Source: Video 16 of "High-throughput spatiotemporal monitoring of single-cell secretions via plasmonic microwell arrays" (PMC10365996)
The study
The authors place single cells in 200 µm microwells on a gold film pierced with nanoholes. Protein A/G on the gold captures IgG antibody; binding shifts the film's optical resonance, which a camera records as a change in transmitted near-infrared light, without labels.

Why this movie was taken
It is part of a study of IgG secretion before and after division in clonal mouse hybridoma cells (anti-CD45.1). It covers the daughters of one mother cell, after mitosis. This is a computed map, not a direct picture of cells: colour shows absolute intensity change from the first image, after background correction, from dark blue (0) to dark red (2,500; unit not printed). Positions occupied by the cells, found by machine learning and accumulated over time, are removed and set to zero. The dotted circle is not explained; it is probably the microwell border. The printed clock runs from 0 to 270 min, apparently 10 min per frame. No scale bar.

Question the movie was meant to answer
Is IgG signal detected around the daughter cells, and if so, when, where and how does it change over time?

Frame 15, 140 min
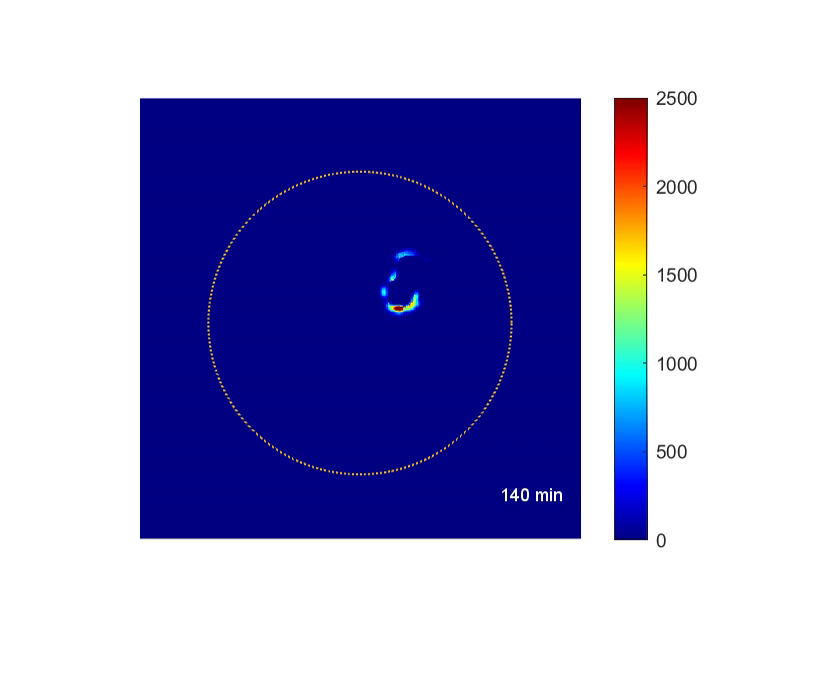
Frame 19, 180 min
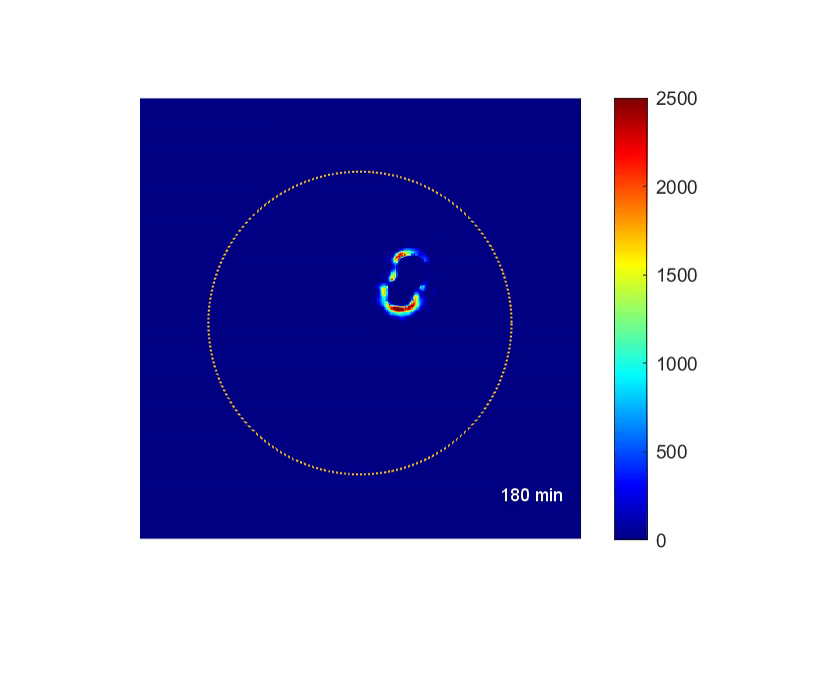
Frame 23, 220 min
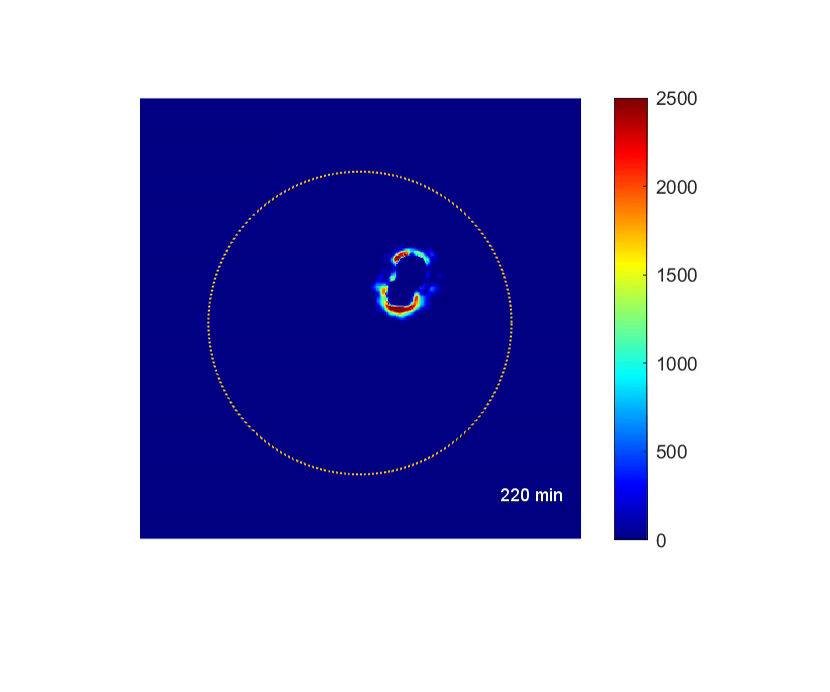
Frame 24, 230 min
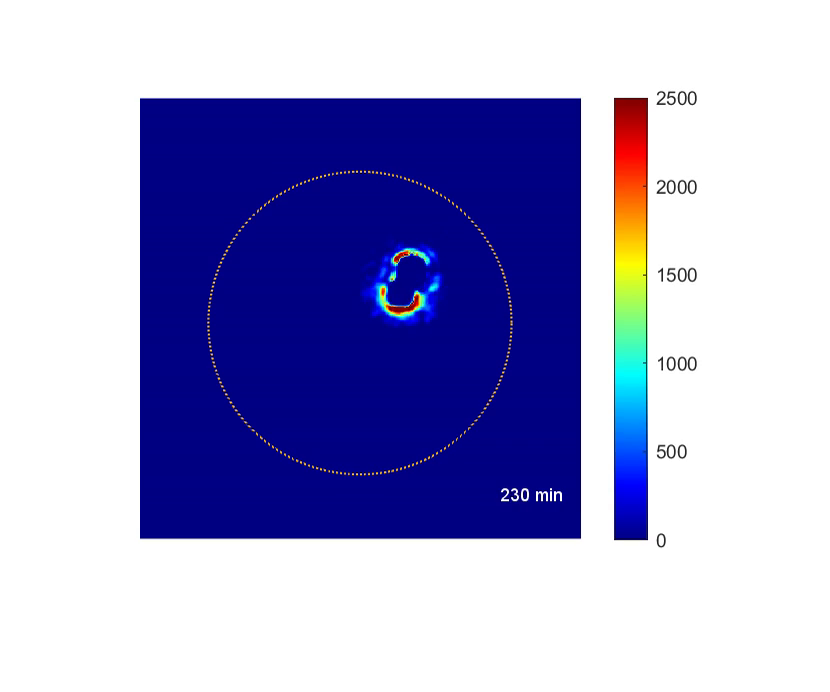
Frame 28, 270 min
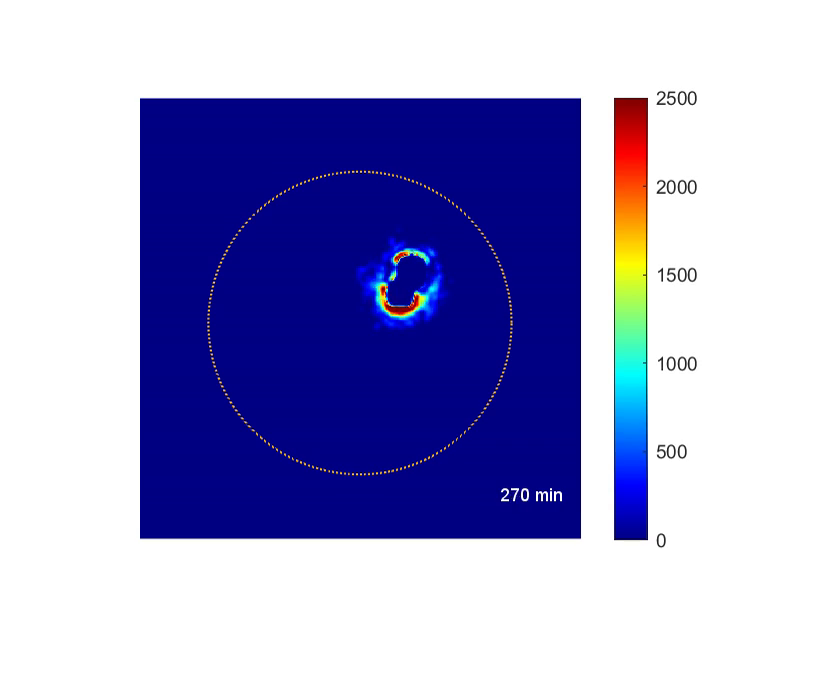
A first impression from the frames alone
A weak halo appears within one 10 min interval as the larger daughter contracts, then persists. For about 220 min nearly all signal stays within a few micrometres of the cells. At 230 min weak patches surround much of the pair, and they remain through 270 min while the halo grows. By the earlier notes, the area above 200 rises by about 60% in that one step, and the larger daughter loses a bright bar and contracts in the paired Video 15. Steady release with gradual filling of protein A/G sites would predict gradual outward spread. The sudden onset could mean that the larger daughter released or leaked a pulse of IgG, or that the halo rim crossed a detection threshold. The coincidence with contraction is one event, so causality is a guess. The halo is at least as dense around the smaller daughter, which argues against the larger cell as its only source.

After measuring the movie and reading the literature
Sudden antibody halo is mostly a display cutoff
In the one cell pair examined, a faint antibody halo seems to switch on in ten minutes, but direct images of the same well show that the area had been darkening for about two hours, and roughly two thirds of the apparent jump comes from a shift in the processed map's cutoff.

The decisive test, raw 16-bit frames with their reference wells, could not be run, and this is one event in one pair. What follows rests on 8-bit Video 15, which images the same well.

The first reader saw the map correctly. Between 220 and 230 min the area above 200 rises 60% and stays up, as the larger daughter's bright bar fades and its outline shrinks from 456 to 404 px. Nothing drifts.

The map is thresholded, however: an absolute difference, minus the mean plus three standard deviations of a reference well at every frame, with optional removal of small distant clusters. Video 15 gives the signed signal without that cutoff. Gold that lights up at 230 had darkened by 0.95 grey levels at 120 min, 1.74 at 140, 2.82 at 200, 2.65 at 220, 3.26 at 230 and 3.81 at 270. Most of the halo was therefore already there.

What changes most is visibility. The cutoff that reproduces the map's area is 3.0-3.9 levels at 190-220 min and 2.1-2.7 at 230-270. Holding it fixed leaves 311-380 of the 958 px step, about one third. At equal raw darkness, the map shows 27% of pixels at 210, 66% at 220 and 94% at 230. Map swings without matching raw change appear in both daughter pairs: at 140-150 min here, and at 260-280 min in Video 12.

Several measurements go the other way. Raw area at fixed cutoffs does jump at 230, by 31%, 67% or 74% at 3, 4 or 5 levels, and the 4-7 px ring steps by 0.80 against a usual 0.18 +/- 0.23. But 3-4 of 16 other intervals had area jumps as large in proportion, and the zone-mean step ranks second, fourth or seventh of 17 depending on normalisation. A small true uptick is thus plausible. The junction excess peaks at 240 and partly reverses, which suits changed refraction beside a reshaping cell better than captured antibody; neither flank keeps an excess over its earlier trend, as a pulse would predict. This is inference, not proof.

Whether the gradual darkening is all IgG is untested: gold near one non-secreting mother darkens too.

The paper plots this step within a linear rise and does not discuss it. Of the reader's two alternatives, threshold crossing is supported, with the refinement that the threshold itself moved; the pulse is not. Which processing step moved it is unknown.

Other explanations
(a) IgG pulse or leak from the larger daughter, about 8%: not excluded, because a modest raw uptick coincides, but there is no lasting excess beside that cell. Excess over the 100-220 min trend at 230-270: larger side 0.20, 0.02, 0.03, -0.15, -0.38; smaller side 0.03, 0.47, -0.31, -0.55, -0.42 (residual SD about 0.25). Against this: the larger-side raw mean alone does step 2.92 to 3.51 at 230 and stays up. (b) Optical change from the reshaping larger cell, about 15% as main cause and a probable contributor: junction excess 0.70, 1.45, 0.78, 0.38, 0.57 (residual SD 0.54) peaks at 240 and partly reverses, unlike lasting capture. (c) Whole-well drift: 291 overlapping shifted control patches changed +0.03 +/- 0.10; but results do depend somewhat on which gold is used as reference. (d) Image shift: excluded at <=0.04 px. (e) Whether the gradual signal is all IgG is untested: gold round the non-secreting mother (1 cell) also darkens, to 3-4 levels within 10 px by 210 min, while its map stays about 400-530 display px.

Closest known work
PMC10365996 (opened): same data; plots the step within a linear rise, does not explain it. PMC12021086 (opened, selected passages) is nearest otherwise: nanohole maps using signed change and an explicit reference-well limit of detection; an IL-12 crescent in a CHO cell fills into a ring before division. Same: gradual filling and a cutoff set by reference mean and 3 sigma. Differs: no halo step at a contraction in the passages read. PMC12697793 (opened, passages on array design only): nothing relevant. PMC11425908 and PMC6310807: search abstracts only. Left as new: nothing biological; only a caution about this map.

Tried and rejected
First raw-map overlay used a wrong offset (only ring and far-patch results kept). Map-only distance profile used a mask including the rim; not used for distances. Per-frame cutoff by linear regression was unstable at low signal and replaced by area-matched and darkness-matched tests. Test for a constant offset in already bright pixels was inconclusive: median rises 105-231 at 230. Line-plus-step fit over 100-270 min gives no support for a step at 230 (SSE 0.775 against 0.776) but is weak: it sees no local plateau, and its best break, still with a negative step, is at 260. My first draft reported only the >3 raw area; the larger >4 and >5 steps are now included.

